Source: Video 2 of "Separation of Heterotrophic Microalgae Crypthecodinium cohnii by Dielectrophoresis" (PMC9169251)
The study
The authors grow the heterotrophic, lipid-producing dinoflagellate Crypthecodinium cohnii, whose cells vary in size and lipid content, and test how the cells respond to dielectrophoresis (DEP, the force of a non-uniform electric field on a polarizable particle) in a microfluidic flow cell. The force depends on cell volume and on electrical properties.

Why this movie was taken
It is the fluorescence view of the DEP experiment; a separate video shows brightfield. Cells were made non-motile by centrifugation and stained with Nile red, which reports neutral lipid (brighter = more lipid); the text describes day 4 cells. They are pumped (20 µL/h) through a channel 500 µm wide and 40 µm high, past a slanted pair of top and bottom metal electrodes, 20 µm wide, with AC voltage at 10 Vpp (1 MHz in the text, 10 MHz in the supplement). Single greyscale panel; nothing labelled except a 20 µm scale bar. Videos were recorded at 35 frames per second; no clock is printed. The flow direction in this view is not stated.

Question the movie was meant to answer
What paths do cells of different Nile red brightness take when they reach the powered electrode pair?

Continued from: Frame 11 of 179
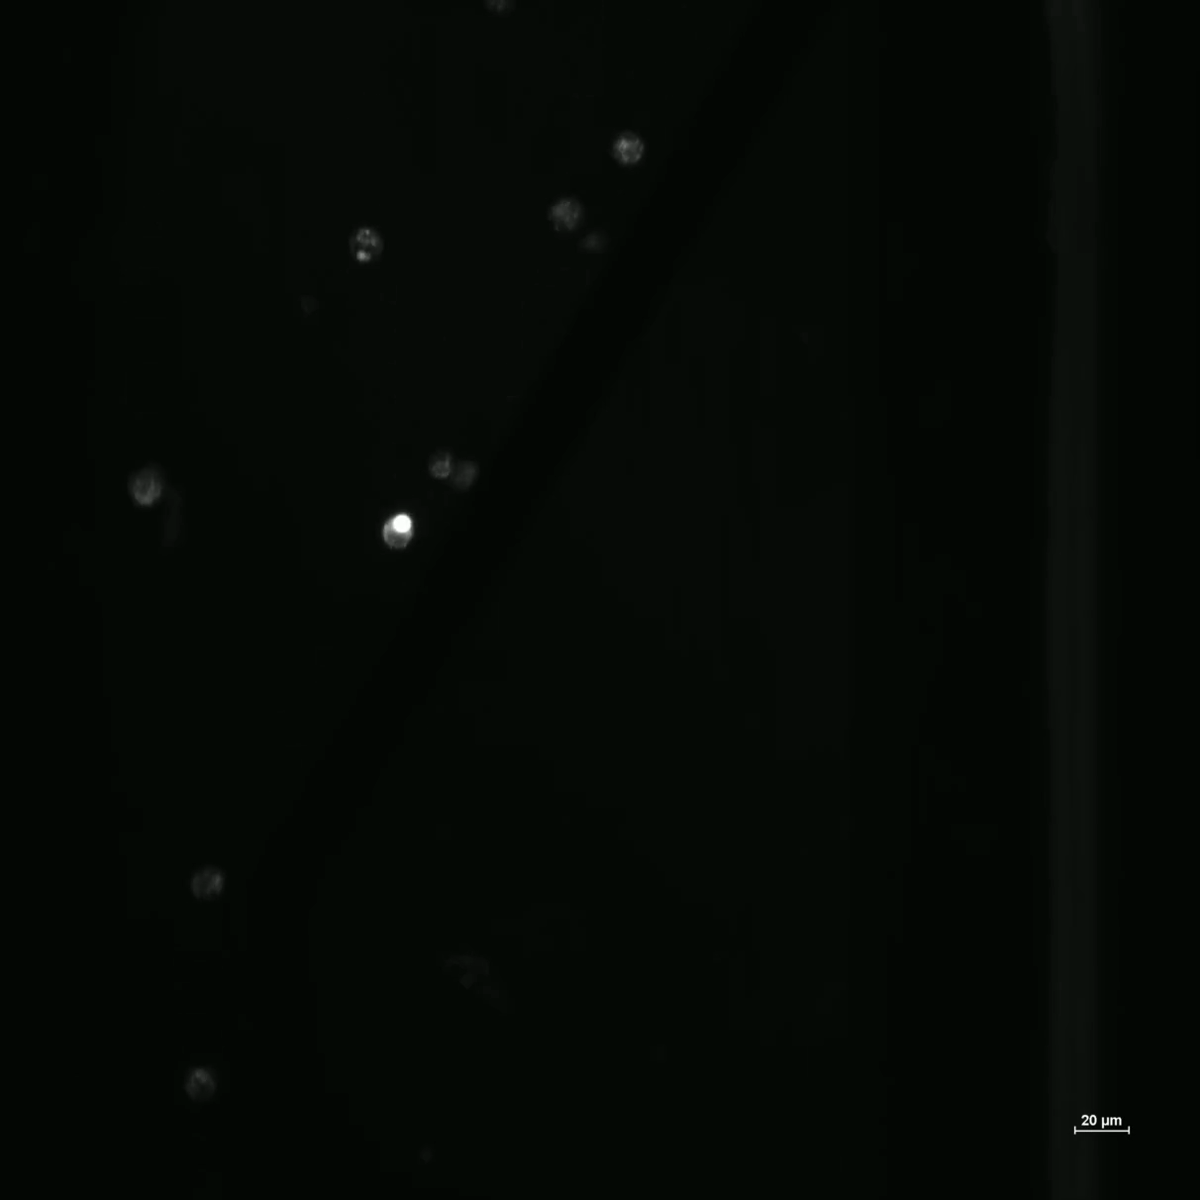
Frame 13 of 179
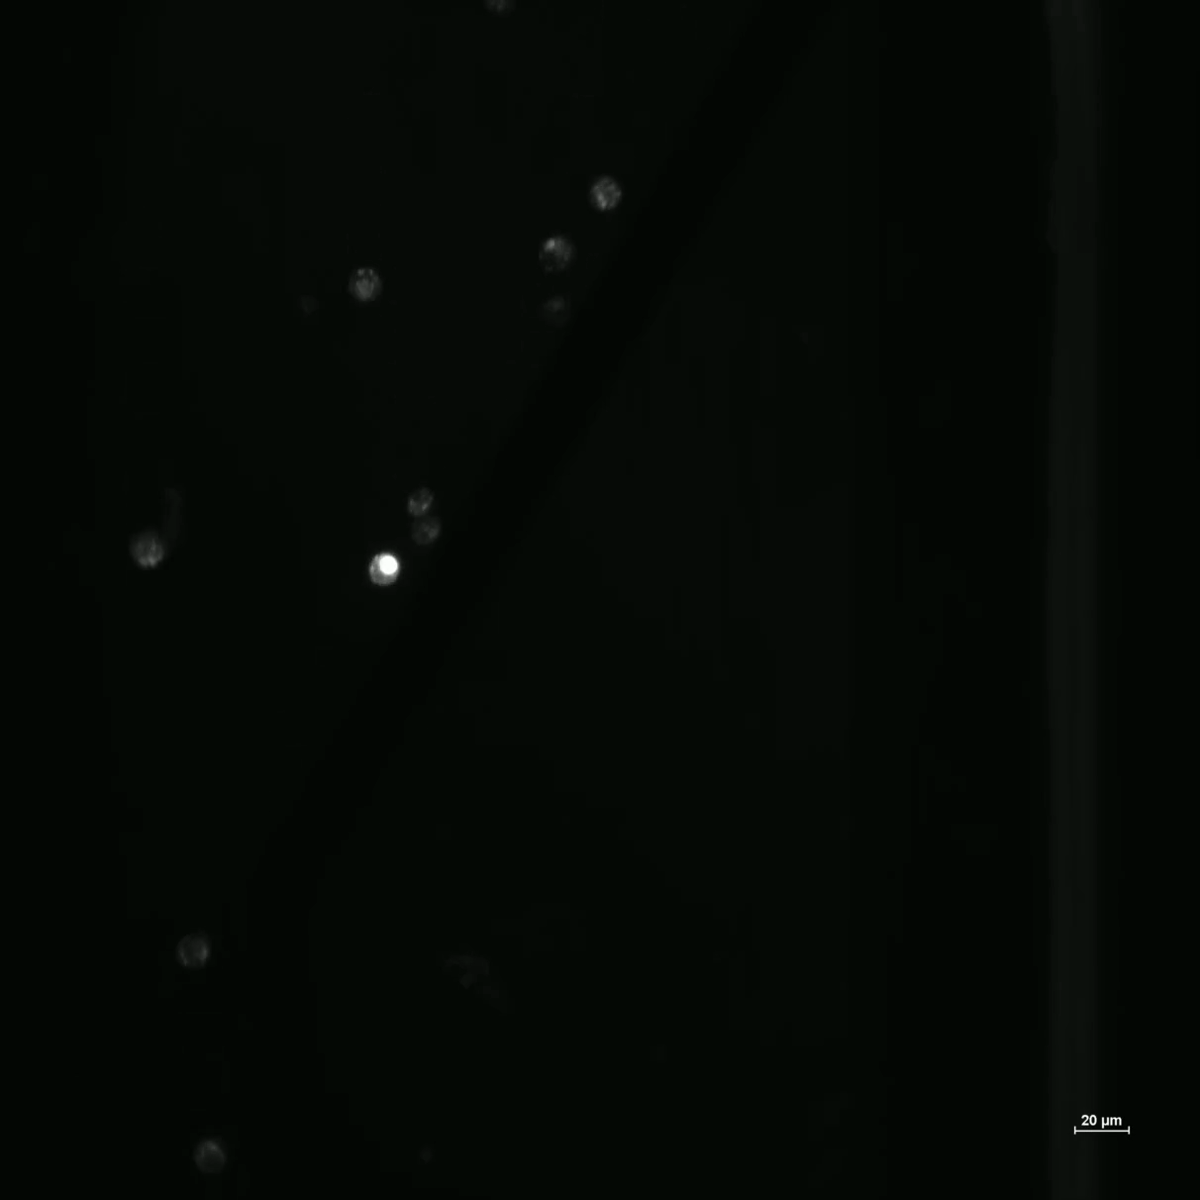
The lipid-rich cell is now clearly being deflected. It moves about 15 µm in 57 ms at roughly 21° to the flow, up from 12°, but is still short of the edge's angle of about 31°. The single dim cell trailing upstream, at a similar gap from the edge, turns by about 26°. That difference is close to measurement error, so the lipid store still has no resolvable effect on steering. A third cell, farther from the edge, bends only about 15°, again favouring proximity.

The two cells still approaching at shallower angles advance only about 15 µm, against 29 µm for the very faint cell already sliding along the edge. Repulsion has a component against the flow, so it probably slows approaching cells; being off mid-height could also explain this.

The attached pair keeps to the edge while pivoting by about 50°, its electrode-side cell swinging ahead. Uneven drag or repulsion on the two cells could cause this. The pair is closing on the lipid-rich cell, so contact could soon complicate that cell's path.

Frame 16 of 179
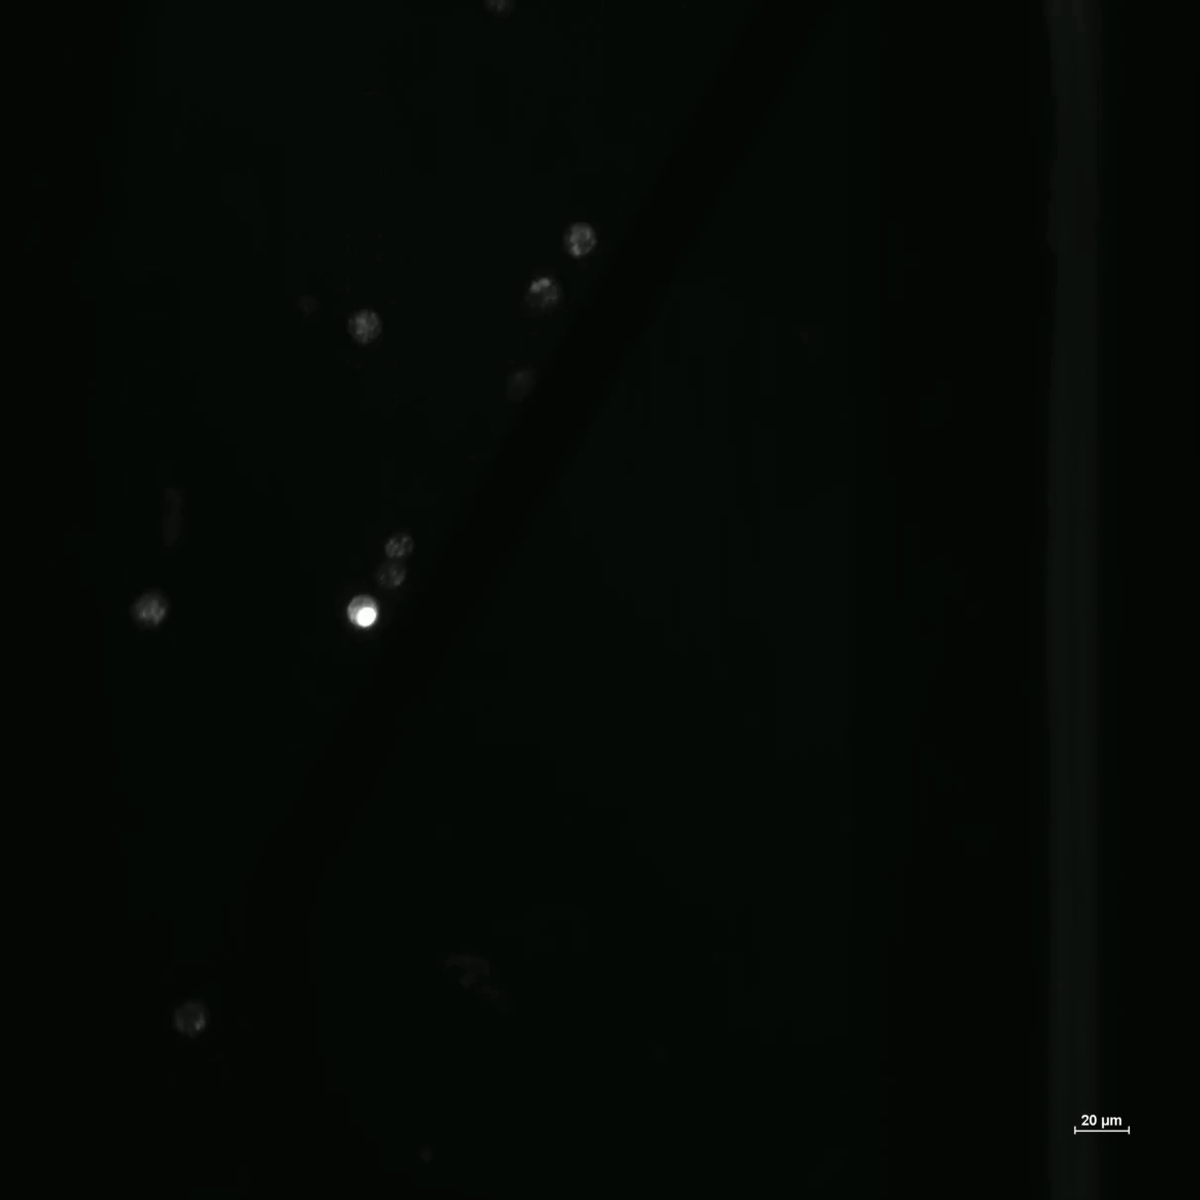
The field has now steered the lipid-rich cell almost into the same lane as the attached pair. Its path reaches about 25° to the flow, against roughly 31° for the electrode, while a dim cell with a similar gap from the edge moves at about 29°. Both are still turning without crossing, so stored lipid again shows no clear effect.

A third cell, only slightly farther out, bends just 17°, so proximity alone no longer looks sufficient; cell size, height or electrical properties may matter. The very faint cell rides closest to the edge, perhaps because faster flow presses it harder against the repulsion. Cells cover about the same distances as in earlier 57 ms steps, so the longer labelled interval probably includes a repeated frame, not slowing.

The pair swings another 30° and closes on the lipid-rich cell without visible contact. That cell's globule rolls to its downstream side, so my earlier suggestion that tumbling had slowed was premature.

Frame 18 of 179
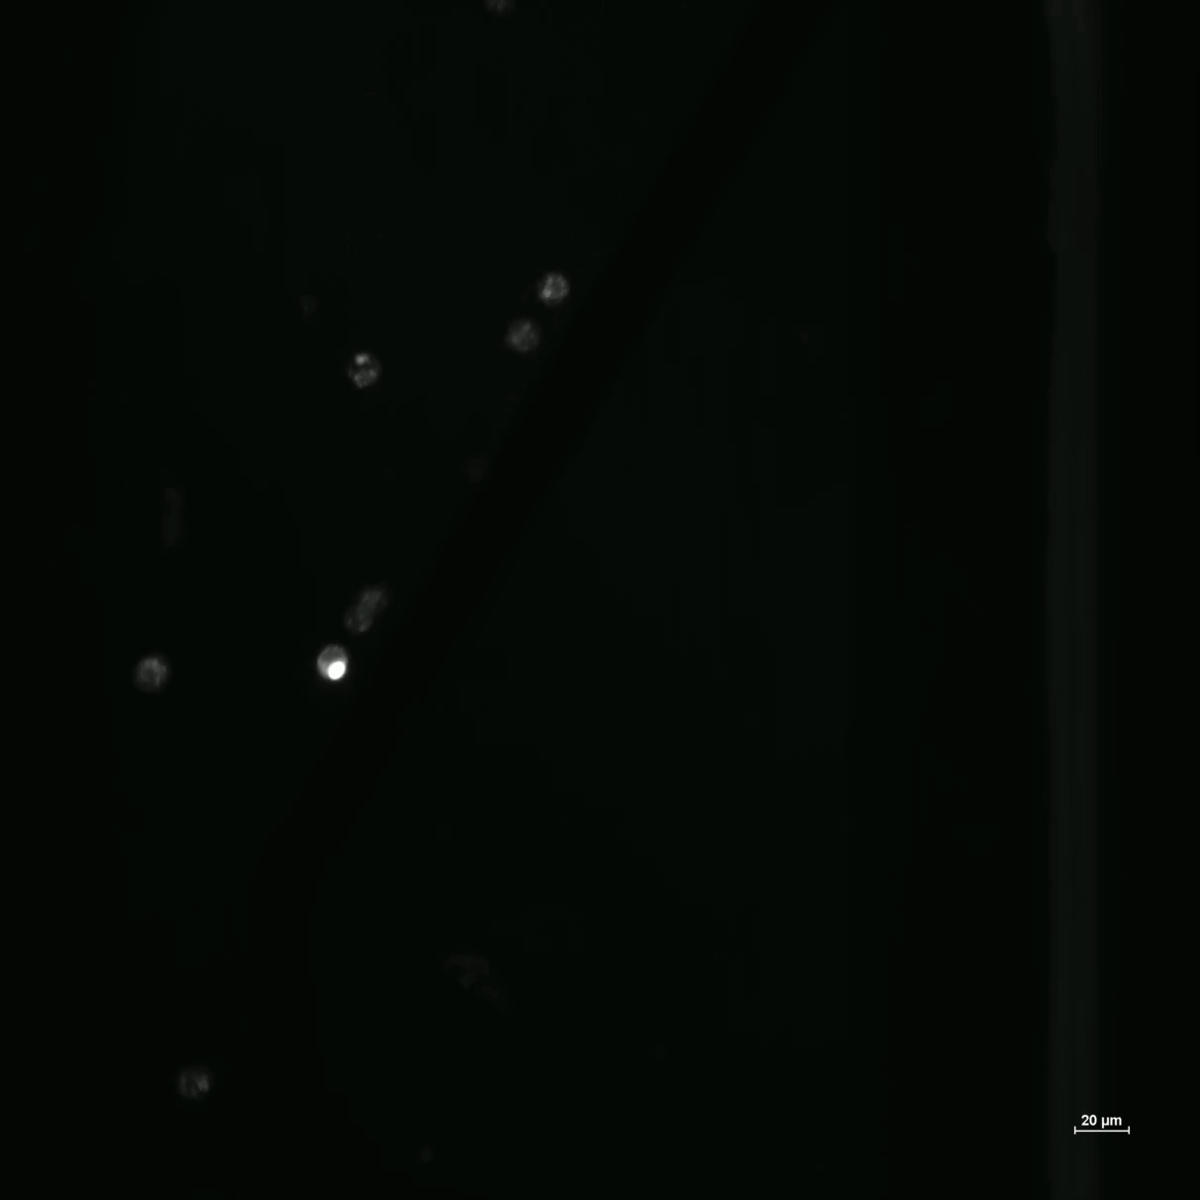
The electrodes have now turned the lipid-rich cell into the same lane as the dim cells. It travels about 31° to the flow, matching the slant, while the dim single cell nearest the edge upstream moves at about 30° and the attached pair at about 30°. The large Nile red-positive store therefore does not prevent repulsion, though a smaller effect could remain hidden by height and position.

The lipid-rich cell also speeds up, from about 15 to 22 µm per 57 ms, so the slowing I noted during its approach did not last. It has probably been pushed toward faster mid-height flow. The pair, moving about 21 µm, no longer closes on it, so contact looks less imminent. The pair blurs and swings roughly 20°, possibly tilting through the focal plane.

The cell that lagged at 17° now turns about 25°, so part of its difference was timing. The very faint cell races ahead, about 36 µm, but its fading outline at the electrode edge makes complete exclusion uncertain.

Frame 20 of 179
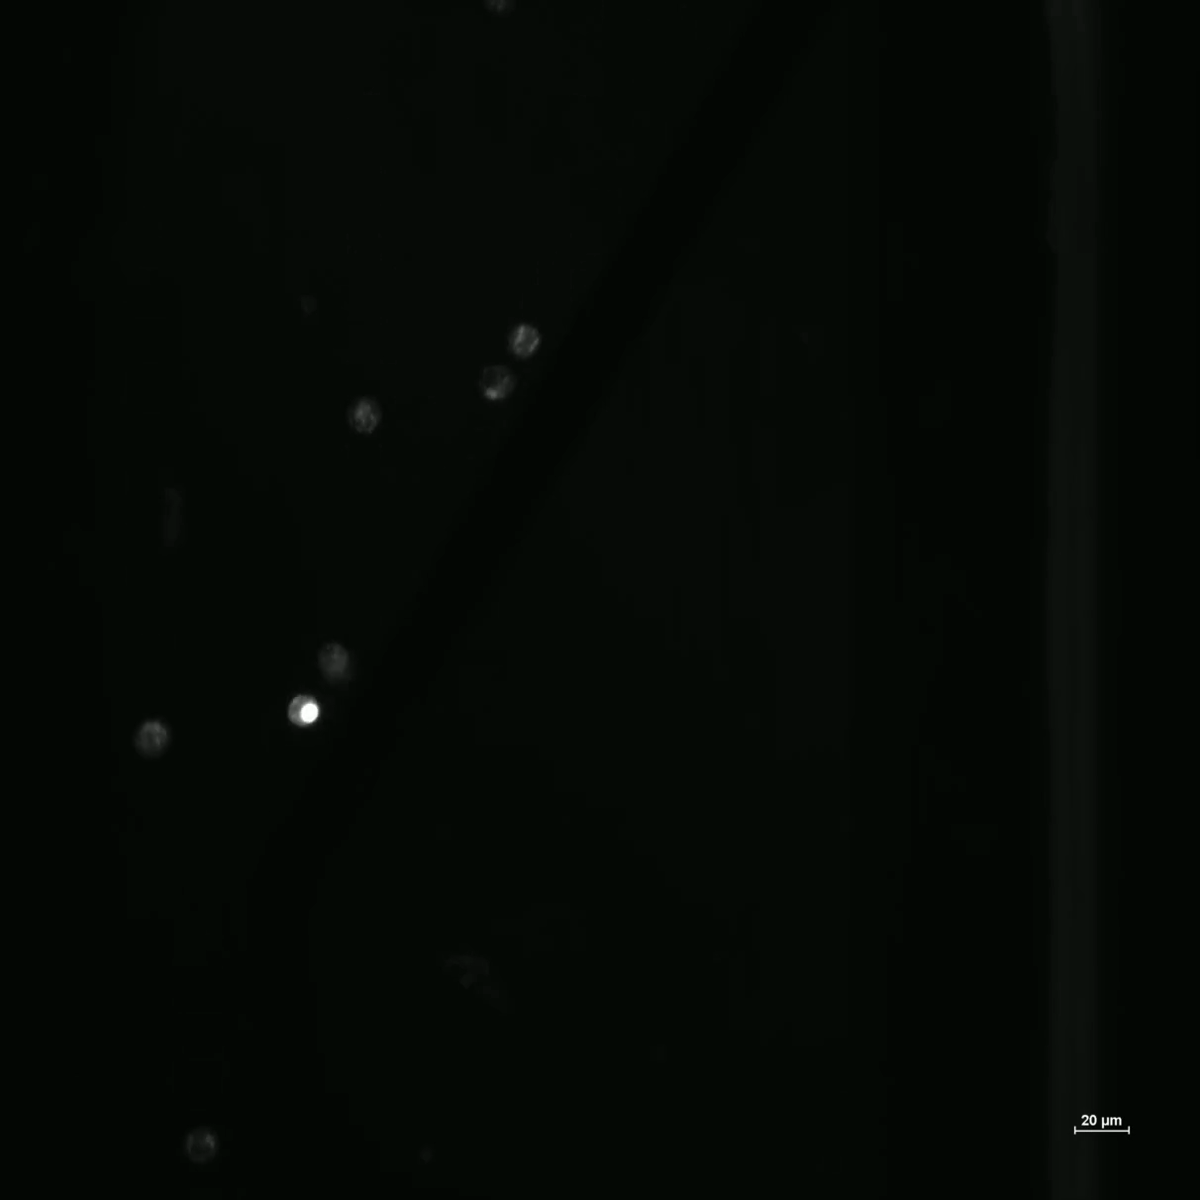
The field now holds cells of very different lipid content on one common path. The lipid-rich cell slides about 18–20 µm in 57 ms at roughly 31° to the flow, and the attached pair somewhat farther at about 29–31°. The two dimmer single cells farther upstream move at about 30° and 25°. The cell that lagged at 17° has therefore nearly caught up, so its lag was probably a matter of timing rather than a weaker response. Two cells well away from the edge still flow straight, at about 18 and 23 µm, so the sideways motion comes from the electrodes.

Cells are also bunching: the gap between the two upstream cells shrinks slightly, from about 20.5 to 19 µm. The pair closes slightly on the lipid-rich cell and now shows a shorter, rounder outline, probably tipping out of the focal plane rather than separating.

The very faint cell fades from view at the electrode edge. It may have passed between the electrodes, hidden by metal, or left focus, so exclusion of every cell is not established.

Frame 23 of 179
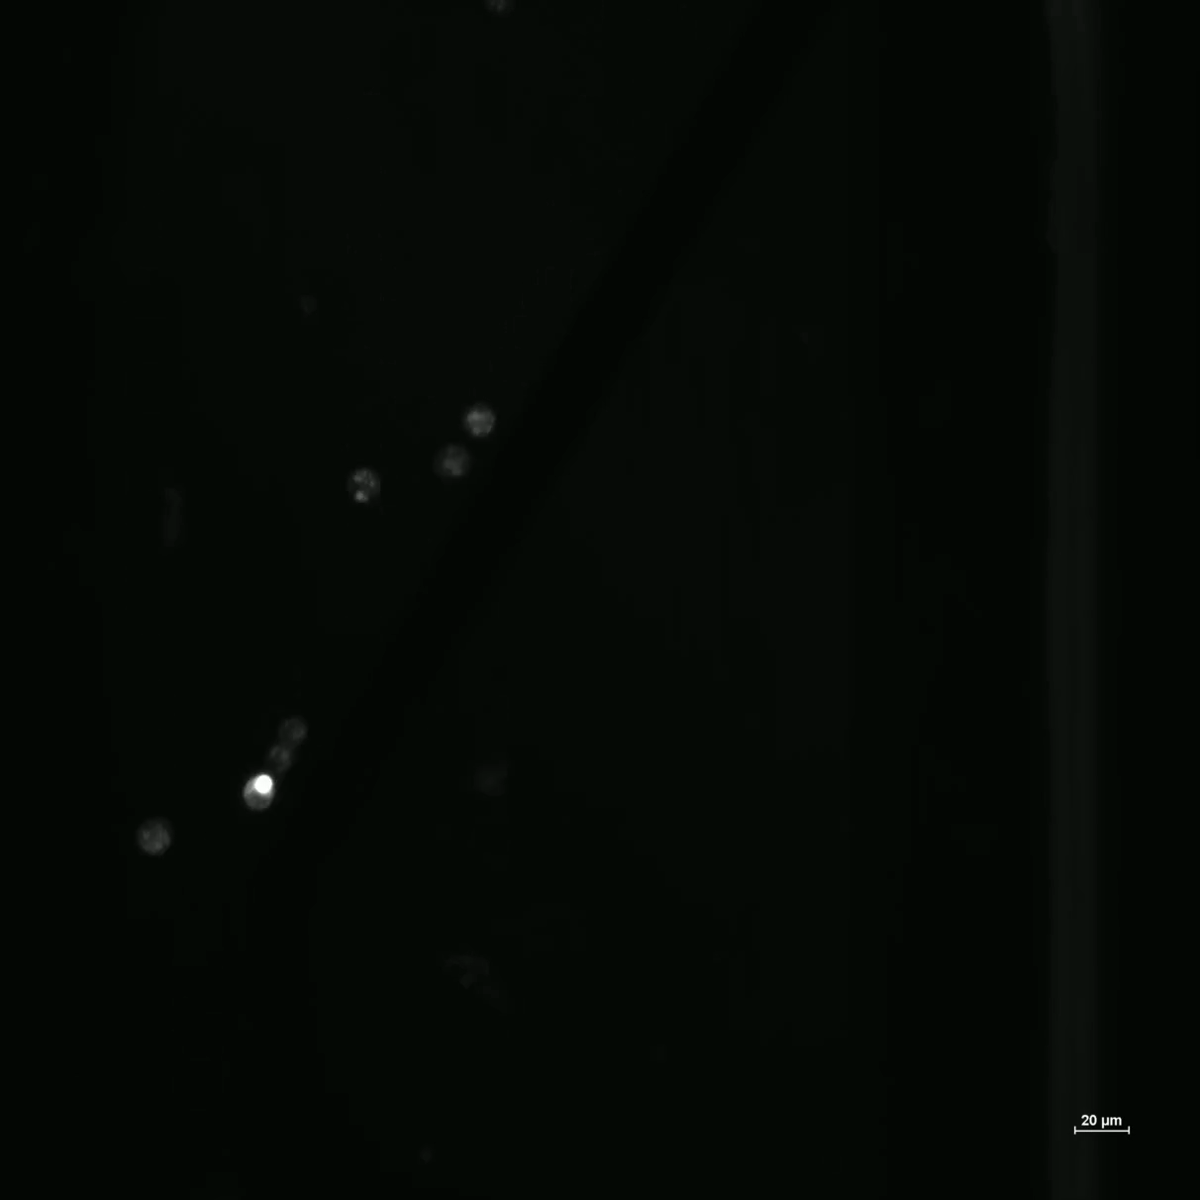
The electrodes keep the lipid-rich cell and the dimmer cells in one lane, but exclusion is probably not complete. A very faint, blurred cell emerges beyond the slant and runs straight downstream at about 22 µm per 29 ms, nearly twice the pace of the faster free cell. Its timing and place fit the faint cell that slid along the edge and vanished there, so it likely crossed under the metal, though the crossing itself is hidden. Summed over its blur, its Nile red signal is no weaker than before it vanished, so defocus alone does not explain the faintness. Little lipid, small size or cell damage could, but lipid cannot be named as the reason it escaped; its fast approach may have overcome the repulsion.

Meanwhile the lipid-rich cell, the attached pair and the two upstream cells all slide 30–33 µm in 86 ms, at about 29–32°. The pair shows two lobes again, confirming that it had tipped rather than separated. It now lines up along the lane almost touching the lipid-rich cell, whose globule rolls toward it. Crowding or induced-dipole attraction could explain this. The upstream cells keep closing slowly, to about 17.5 µm apart.

